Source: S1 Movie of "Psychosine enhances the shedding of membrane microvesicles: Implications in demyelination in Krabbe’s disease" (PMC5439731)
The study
Psychosine is a sphingolipid that accumulates in Krabbe's disease, a genetic disease in which myelin is lost. The authors test how it affects the organisation, fluidity and stability of membranes, using mouse red blood cells, oligodendrocytes and purified myelin, including material from the Twitcher mouse model.

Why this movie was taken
Red blood cells serve as a simple plasma membrane model. Cells (wild-type mouse, according to the text) were immobilised on poly-lysine-coated coverslips and labelled with BODIPY-SM, a fluorescent sphingomyelin analogue inserted in the plasma membrane, shown here in grey. Psychosine (2 µM) was added on the microscope stage. Live confocal imaging, single panel, one image every 5 min for 60 min according to the caption; the file holds more distinct frames than this implies, so time per frame is unsure. No clock or scale bar is visible in the frames supplied. A separate movie shows vehicle (DMSO) control cells.

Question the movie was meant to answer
Does the labelled membrane or the shape of the red blood cells change during exposure to psychosine, and if so how, where and when?

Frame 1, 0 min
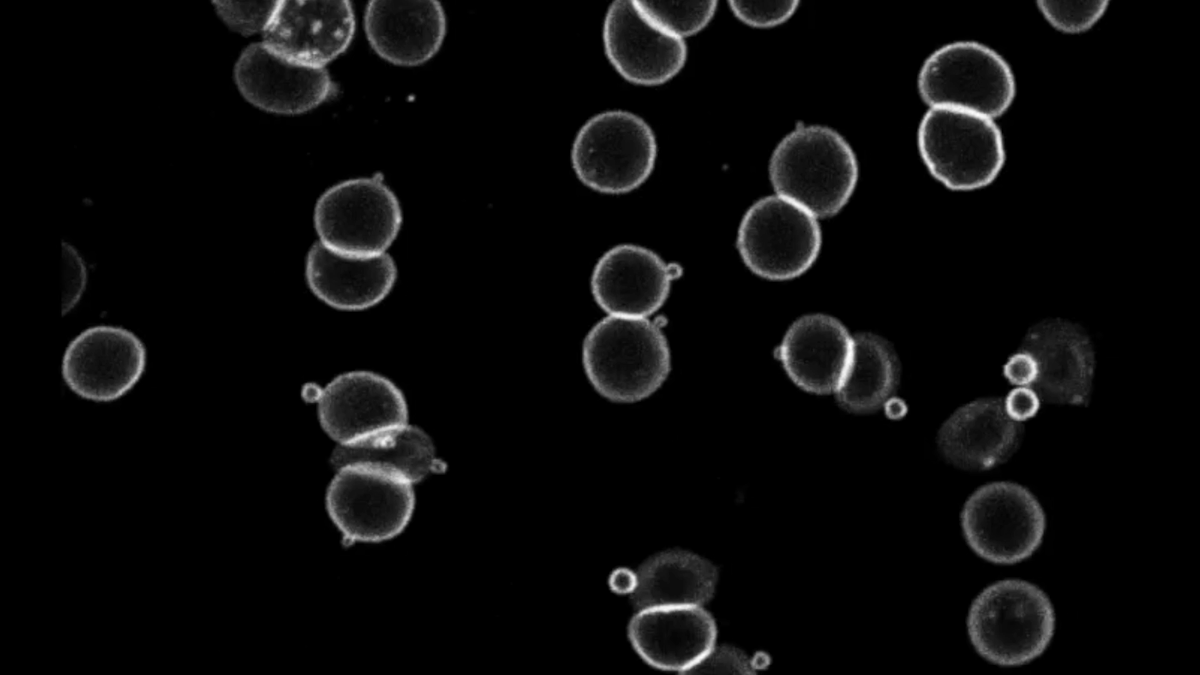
Mature red cells lack a nucleus and internal organelles, so nearly all their lipid lies in one plasma membrane, a bilayer tethered to a spectrin–actin skeleton that lets it deform and recover. BODIPY-SM sits in that bilayer and reports where labelled membrane is, which is why most cells appear as thin, fairly even rings around a dark interior; the label does not show whether that interior still holds haemoglobin. Psychosine has a single acyl-free sphingoid chain, a galactose head and a positively charged amine. It should enter the outer leaflet easily and could disturb lipid packing, curvature or the bilayer's hold on its skeleton; the movie tests whether that happens.

At this point most cells are rounded and intact, singly or pressed into pairs and stacks. Their contacts look brighter, most simply because two labelled membranes lie together there. The population is not pristine, though: about a dozen small buds or hollow, membrane-bounded vesicles already sit at cell edges, one cell has bright spots across its surface, and a few look dim and hazy, perhaps because they are damaged or cut at another height. Poly-lysine adhesion, handling or very early psychosine action could each explain the buds, since the delay after addition is unknown. Only further budding or membrane loss from here, judged against vehicle cells, would implicate psychosine.

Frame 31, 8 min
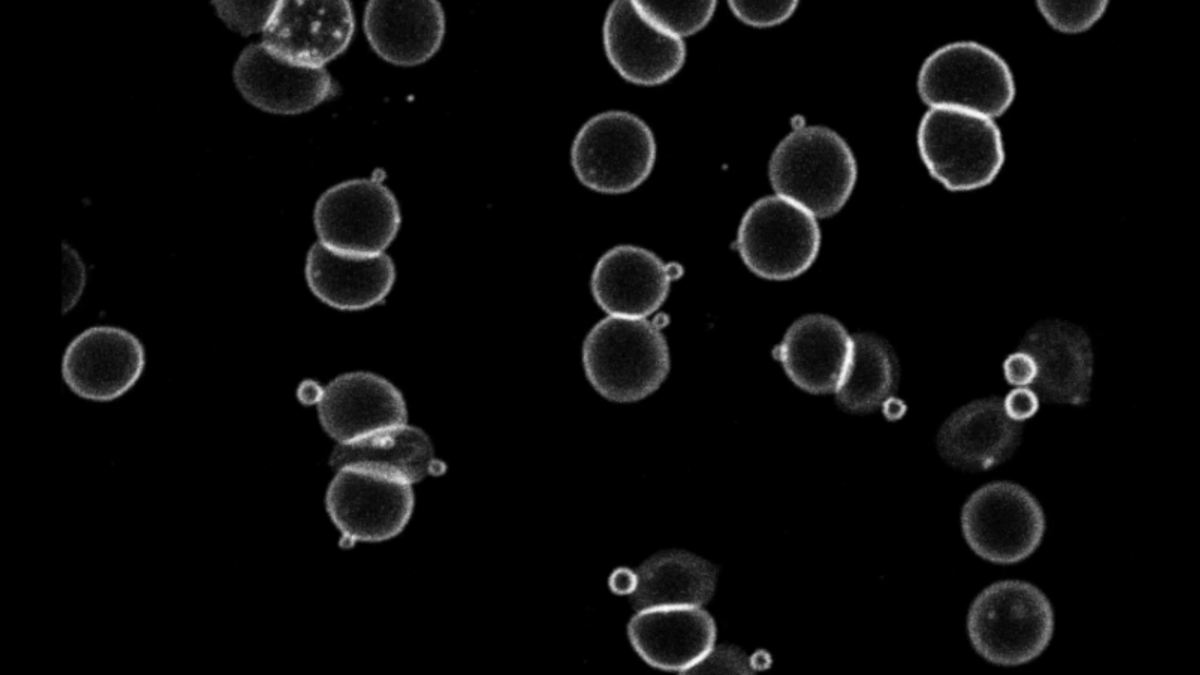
The red cells are still pushing membrane outward, so at least some of the buds seen at the start belong to an ongoing process rather than being fixed handling damage. On the upper cell of one pair, a small nub swells gradually into a hollow BODIPY-SM-lined bud. Its neighbour gains a faint new nub, as does the lower cell of another pair, and a vesicle beside the three-cell stack enlarges slightly. The other large vesicles barely change, and none visibly drifts away.

Growth at discrete points suggests local failure of the bilayer's hold on the spectrin skeleton, letting a patch bulge and round up. Psychosine entering the outer leaflet would probably favour this by expanding that leaflet, although the movie cannot show where psychosine is. The parent cells keep their size, contacts and continuous labelled rims, which fits buds this small using only a little membrane and argues against wholesale membrane breakdown so far.

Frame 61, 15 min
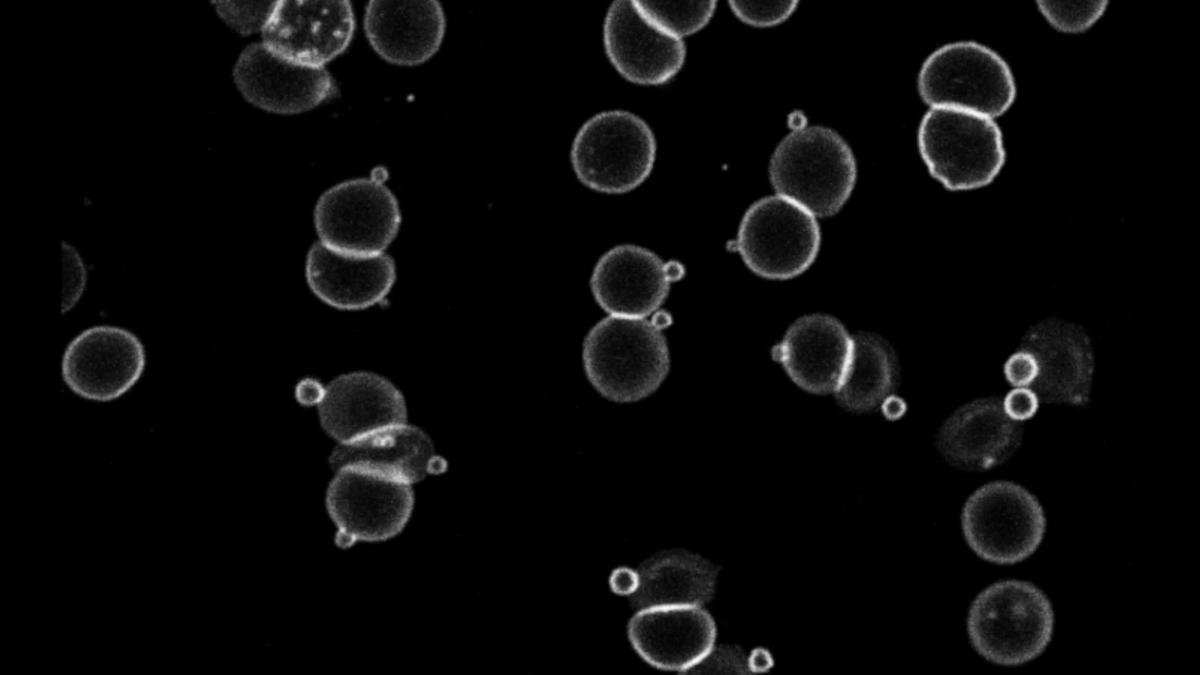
The red cells keep feeding membrane into the bud sites they already have, with no clear new ones opening. The upper cell of the budding pair grows its hollow bud most, by more than a third in width, while the faint nub on its lower neighbour lengthens outward and begins to show a hollow centre. The buds on the upper cell of the left pair and the lowest cell of the three-cell stack also swell or round up, and the nub on the lower cell of the left pair stands out slightly more. The largest vesicles hardly change.

Cells therefore seem to pass through a similar sequence out of step, each mostly at one visible site. Probably, once a patch escapes the skeleton, fluid lipid flows into it more easily than it lifts a new patch. BODIPY-SM lines the buds, so labelled membrane enters them, but this does not show that sphingomyelin is selectively sorted there. One bean-shaped cell beside a contact at the top of the field responds differently: its free end gains a broad bright cap instead of a bud, perhaps membrane folding or bulging obliquely through the plane. No bud visibly leaves its cell; whether any neck has already been cut cannot be resolved.

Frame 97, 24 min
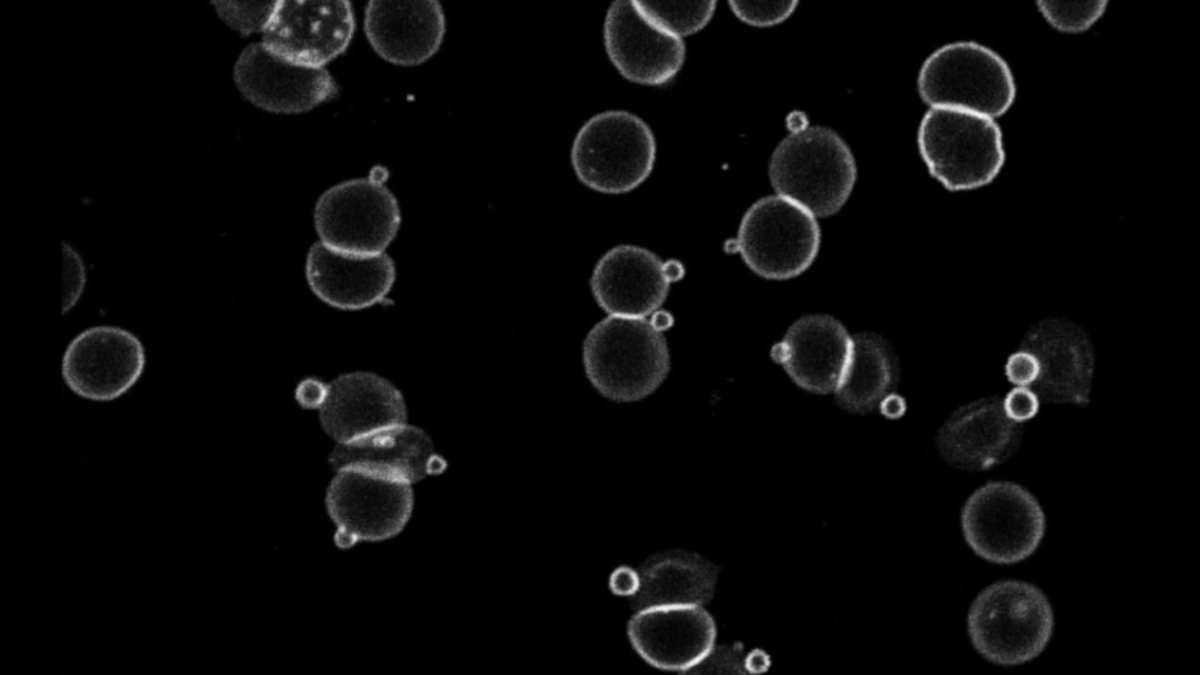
The red cells' budding slows but does not stop: early and late buds alike still gain width, only less quickly than before. On the lower cell of the budding pair, the nub opens into a small, clear BODIPY-SM-lined ring on a narrow base, so it follows its upper neighbour's course, and that neighbour's bud grows by only about a seventh. The vesicles on the three-cell stack also widen slightly. The nub on the lower cell of the left pair briefly rounds up, then thins back to a pointed projection, so a small bud can be mobile or unstable before it settles. A new tiny bright spot, the start of a bud or vesicle, appears beside a dim cell at the field edge.

Slowing suggests that each bud draws on a limited supply of membrane, probably because the skeleton still holds the surrounding bilayer and little spare area remains; psychosine uptake levelling off could look the same. Parent cells keep their size and continuous rims, and older vesicles stay beside them, held by a neck or simply stuck to the poly-lysine. The bean-shaped cell's bright cap strengthens and spreads beyond its old rim, while several single cells still show no bud, although one optical plane would miss buds above or below it.

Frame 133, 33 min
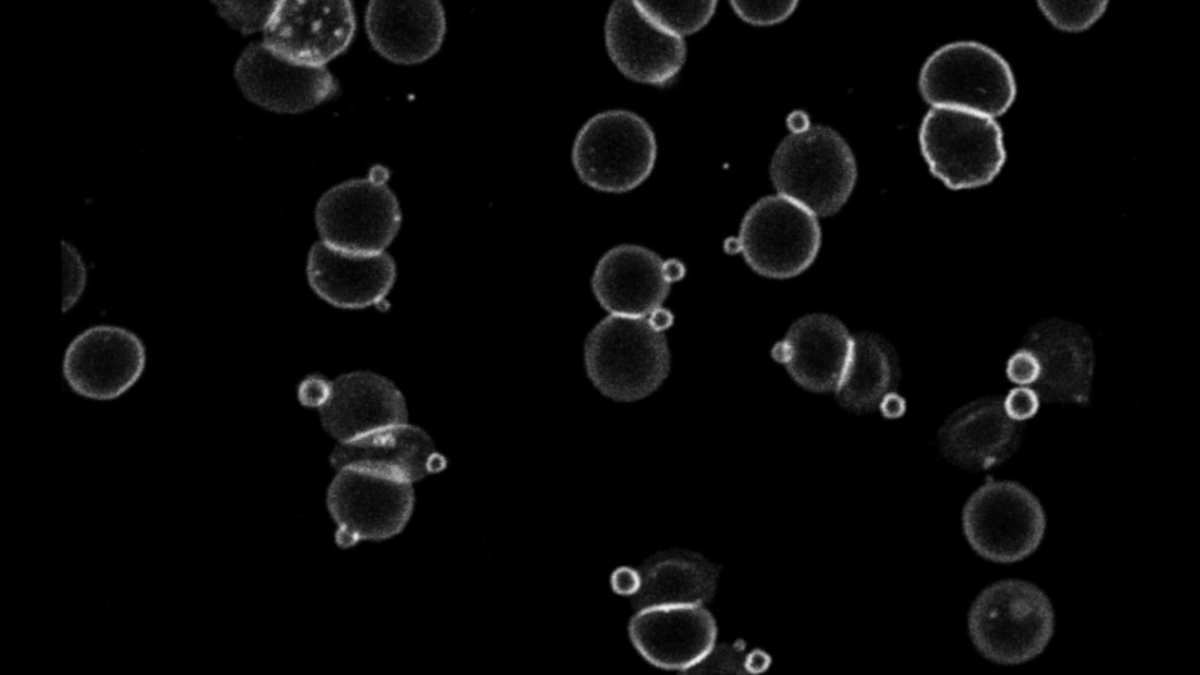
The red cells are still opening and maturing buds at a few late sites, while older buds widen only slightly. On the lower cell of the left pair, the thin, pointed projection draws in and rounds up again into a small bud with a hint of a hollow centre, this time keeping that form. Probably, once enough bilayer slips free of the spectrin skeleton, it can relax from a narrow protrusion into a sphere; the projection could also have swung through the plane of focus. The spot beside the dim cell at the field edge becomes a small, distinct bud.

A faint nub also appears on the previously smooth single cell beneath the dim cells, although their closeness leaves its parent slightly uncertain. If it is that cell's own, budding needs no contact with another red cell, and a cell can stay smooth for many minutes before a patch gives way. This favours cell-to-cell differences in skeletal hold or psychosine uptake over a simple, shared end to budding. Parent rims stay continuous, and no vesicle visibly leaves.

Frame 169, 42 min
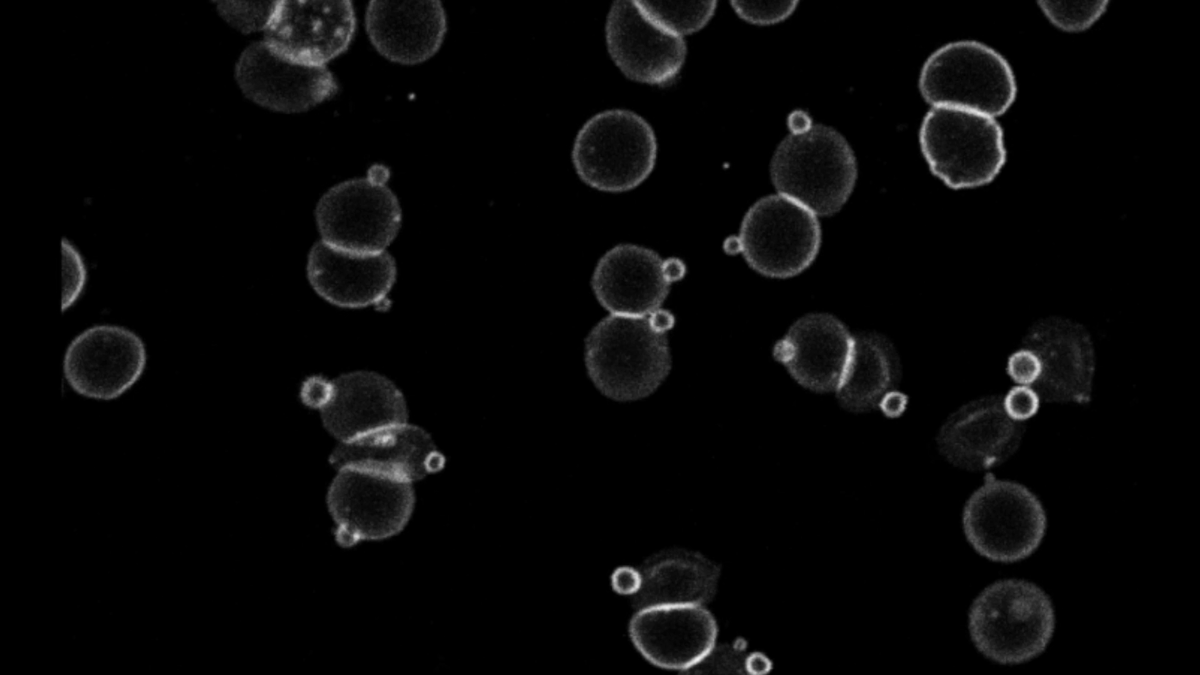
The red cells now bud slowly, with membrane still bulging most visibly at the latest site. The nub on the single cell beneath the dim pair thickens into a small projection still attached to that cell's rim. This strengthens the earlier reading that an isolated cell can bud, although its tip nearly touches the dim cell above, so a shared tether remains possible. Several older buds widen by a further few per cent, so the supply of releasable bilayer, or psychosine uptake, is dwindling but not clearly exhausted.

The small bud on the lower cell of the left pair alternates between compact and hollow without lasting growth, probably because a small, flexible bud tilts or moves through the focal plane. Parent rims remain continuous.

A cell cut off by the field edge abruptly brightens its rim in the last image, by nearly twofold, while its neighbours do not change. Vehicle cells in the companion movie make the same kind of one-step, one-cell jump, many of them and by several-fold, so this need not be a psychosine effect or a chance tilt. It could mark sudden loss of haemoglobin, which strongly quenches dyes emitting below 600 nm (PMC2582953), or sudden access to more label; the movie reports neither directly.

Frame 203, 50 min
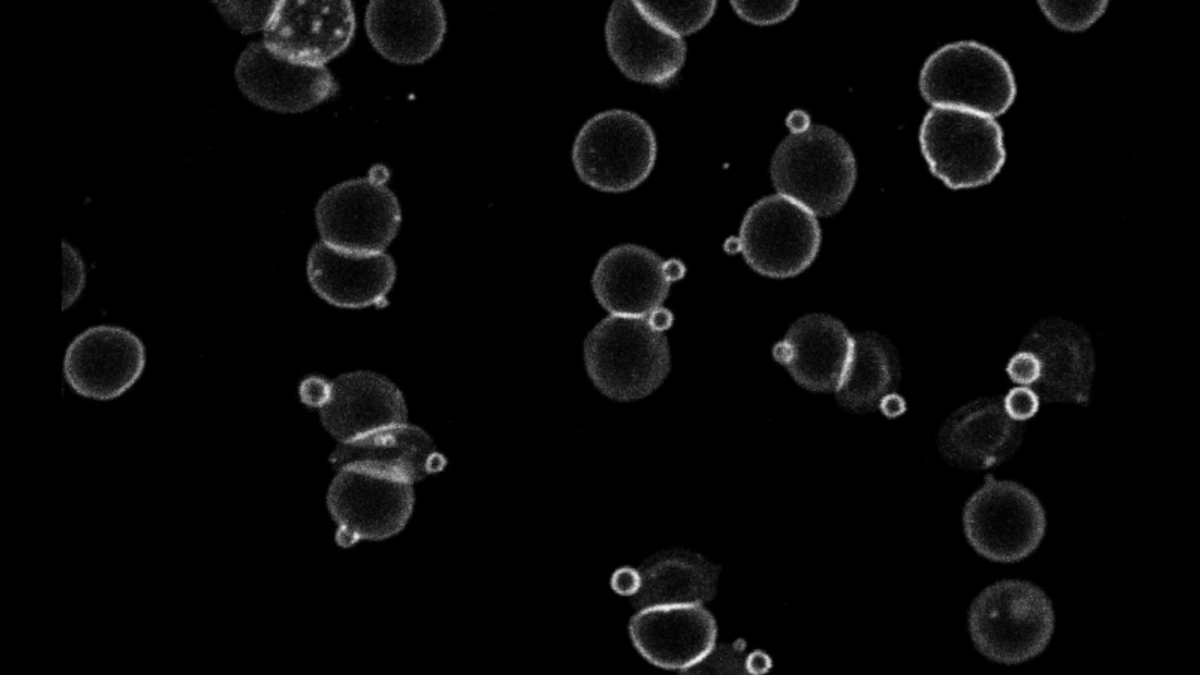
The red cells add only small changes in the one new image here, at about 45 min. The nub on the single cell beneath the dim pair is slightly fuller, the established BODIPY-SM-lined buds keep about the same width beside their parents, and the small bud on the lower cell of the left pair stands out with a hollow centre. The cell cut off by the field edge keeps the bright rim it gained at its sudden jump, so that change persists across two successive images and fits a lasting change in the cell better than a flicker.

From about 47 min the biology cannot be read forward, because the movie replays the images already shown from about 33 min at a different brightness. The apparent return of the edge cell to a dim rim, the thinner nub on the single cell and the more compact bud on the left pair are therefore earlier states shown again, not dimming or resorption. Whether budding has reached a plateau, from exhausted bilayer or levelling psychosine uptake, is not shown. In the real sequence parent rims stay continuous, so the visible response remains local budding without general membrane breakdown.

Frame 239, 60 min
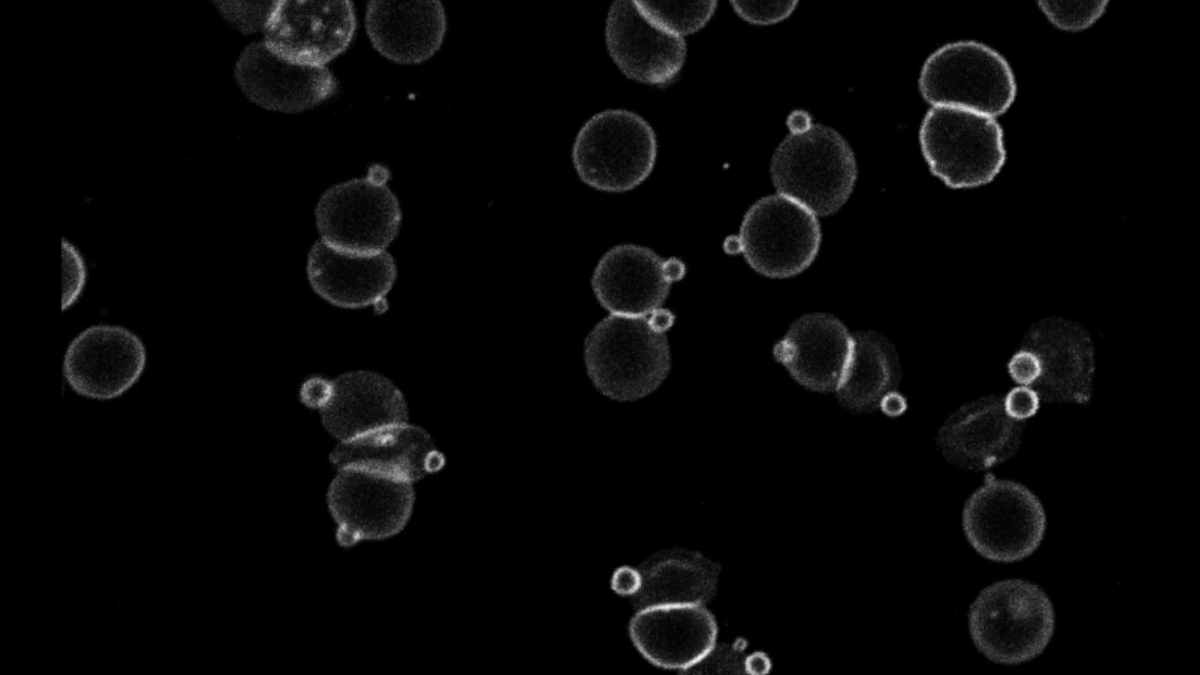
The red cells show no new state in this stretch. Every image repeats one already seen between about 36 and 45 min, so the hour's end cannot be used as evidence for a plateau, and the last true state is the one at about 45 min. The outward swing of the small bud on the lower cell of the left pair and the second brightening of the cell at the field edge are the earlier events replayed. That cell brightens once in the record and stays bright.

Taken to its last real image, bilayer bulges locally and rounds into BODIPY-SM-lined vesicles while parent rims stay continuous, and several cells remain smooth in this plane, so the response is uneven between cells. Psychosine probably promotes this by expanding the outer leaflet and weakening skeletal hold; single-chain lipids that cannot flip do drive budding of model liposomes in this way (PMC10598287). The comparison with vehicle is a matter of degree: vehicle cells start smooth, and a few of them also raise small buds and corners late in their movie.

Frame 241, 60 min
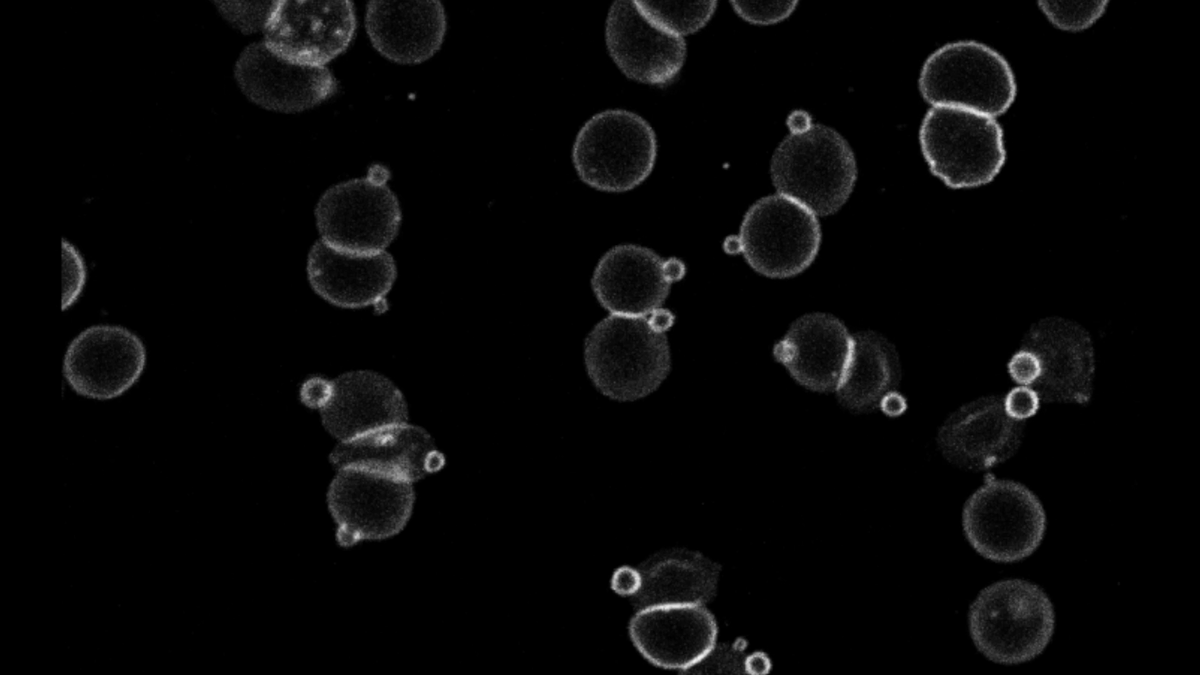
The red cells do not change between these two frames because both show the same held image, itself a repeat of the one at about 45 min. They add no evidence for a plateau and cannot separate exhausted releasable bilayer from levelling psychosine uptake.

That last recorded state still shows cells that have neither shed their buds visibly nor lost their outlines after the exposure filmed. Their vesicles therefore remain tethered by necks or stuck to the parent or the poly-lysine, which this plane cannot tell apart.

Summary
Mature red cells have essentially one membrane, a lipid bilayer held to a spectrin–actin skeleton. During the exposure, small patches of that bilayer bulge out and round into hollow, BODIPY-SM-lined buds, usually one visible bud per cell, while cell bodies keep their diameter to within a few per cent. At 0 min about a dozen buds or vesicles already exist. Between 0 and 15 min nubs inflate fastest: on the upper cell of one pair, a nub about a tenth of the parent's width becomes a ring about a fifth of it, and reaches over a quarter by 45 min. Its neighbour's later bud becomes a clear ring by about 24 min. Late sites open between about 19 and 33 min, including a tiny ring beside a dim cell at the field edge and a nub on a single cell below the dim cells. Growth slows but continues weakly to about 45 min, and no bud visibly departs. From about 47 min the movie replays the images of about 33–45 min at another brightness, so nothing after 45 min is new.

Psychosine probably expands the outer leaflet and loosens skeletal hold locally. The slowing could mean that releasable bilayer runs out or that psychosine uptake levels off.

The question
Yes: labelled membrane changes shape during psychosine exposure. It forms discrete buds at cell edges, growing fastest in the first 15–24 min, with late sites and slow growth up to the last real image. Comparing 0, 15 and 45 min shows this best; the later images should not be used. Several cells stay smooth, one becomes scalloped, and another grows a broad bright cap at its free end.

The time scale is uncertain: there are only 16 different images, which does not match the 13 expected from one every 5 min for 60 min. Causation is answered only partly. Vehicle cells begin smooth and far fewer bud: in the last images of their movie, three of roughly thirty cells carry clear small buds and about three more have corners or bulges. So budding is not exclusive to psychosine, and the psychosine field began already budded. The movie does not show membrane fluidity or completed vesicle release.

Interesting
1. Rims of budded cells fade more than those of cells without edge buds. By about 33 min most budded cells keep roughly 45–60% of their starting rim signal, most unbudded ones 70–85%, while many buds stay bright or brighten. Labelled lipid may drain into buds, but bleaching, focus or a changed tilt of the rim could contribute. The difference is fairly certain, its cause is not. Test with z-stacks, a second lipid dye and bleaching controls.

2. The lower cell of the bright pair, already angular at its lower edge at 0 min, grows more scalloped until about 21–24 min and then stays so, without a rounded bud; its partner stays smooth. It may be crenating with its skeleton attached. Test by imaging spectrin or band 3 alongside lipid, with vehicle controls.

3. Single cells can brighten in one step. A cell at the field edge nearly doubles its rim signal at about 42 min and stays bright at 45 min. Many vehicle cells do so by several-fold, one after another, and the clear vehicle buds appear later, on cells that have already brightened. Sudden haemoglobin loss could relieve quenching (haemoglobin quenches dyes emitting below 600 nm, PMC2582953); sudden access to dye is an alternative. If so, budding cells here may be ghosts or damaged cells. Confidence is low. Test with an impermeant dye and haemoglobin absorbance.

4. Two dim cells beside large vesicles show a hazy inner band from the start that sharpens into a curved line by about 24–33 min. They may be ghosts folding inward or flattened cells cut obliquely. Test with z-stacks.

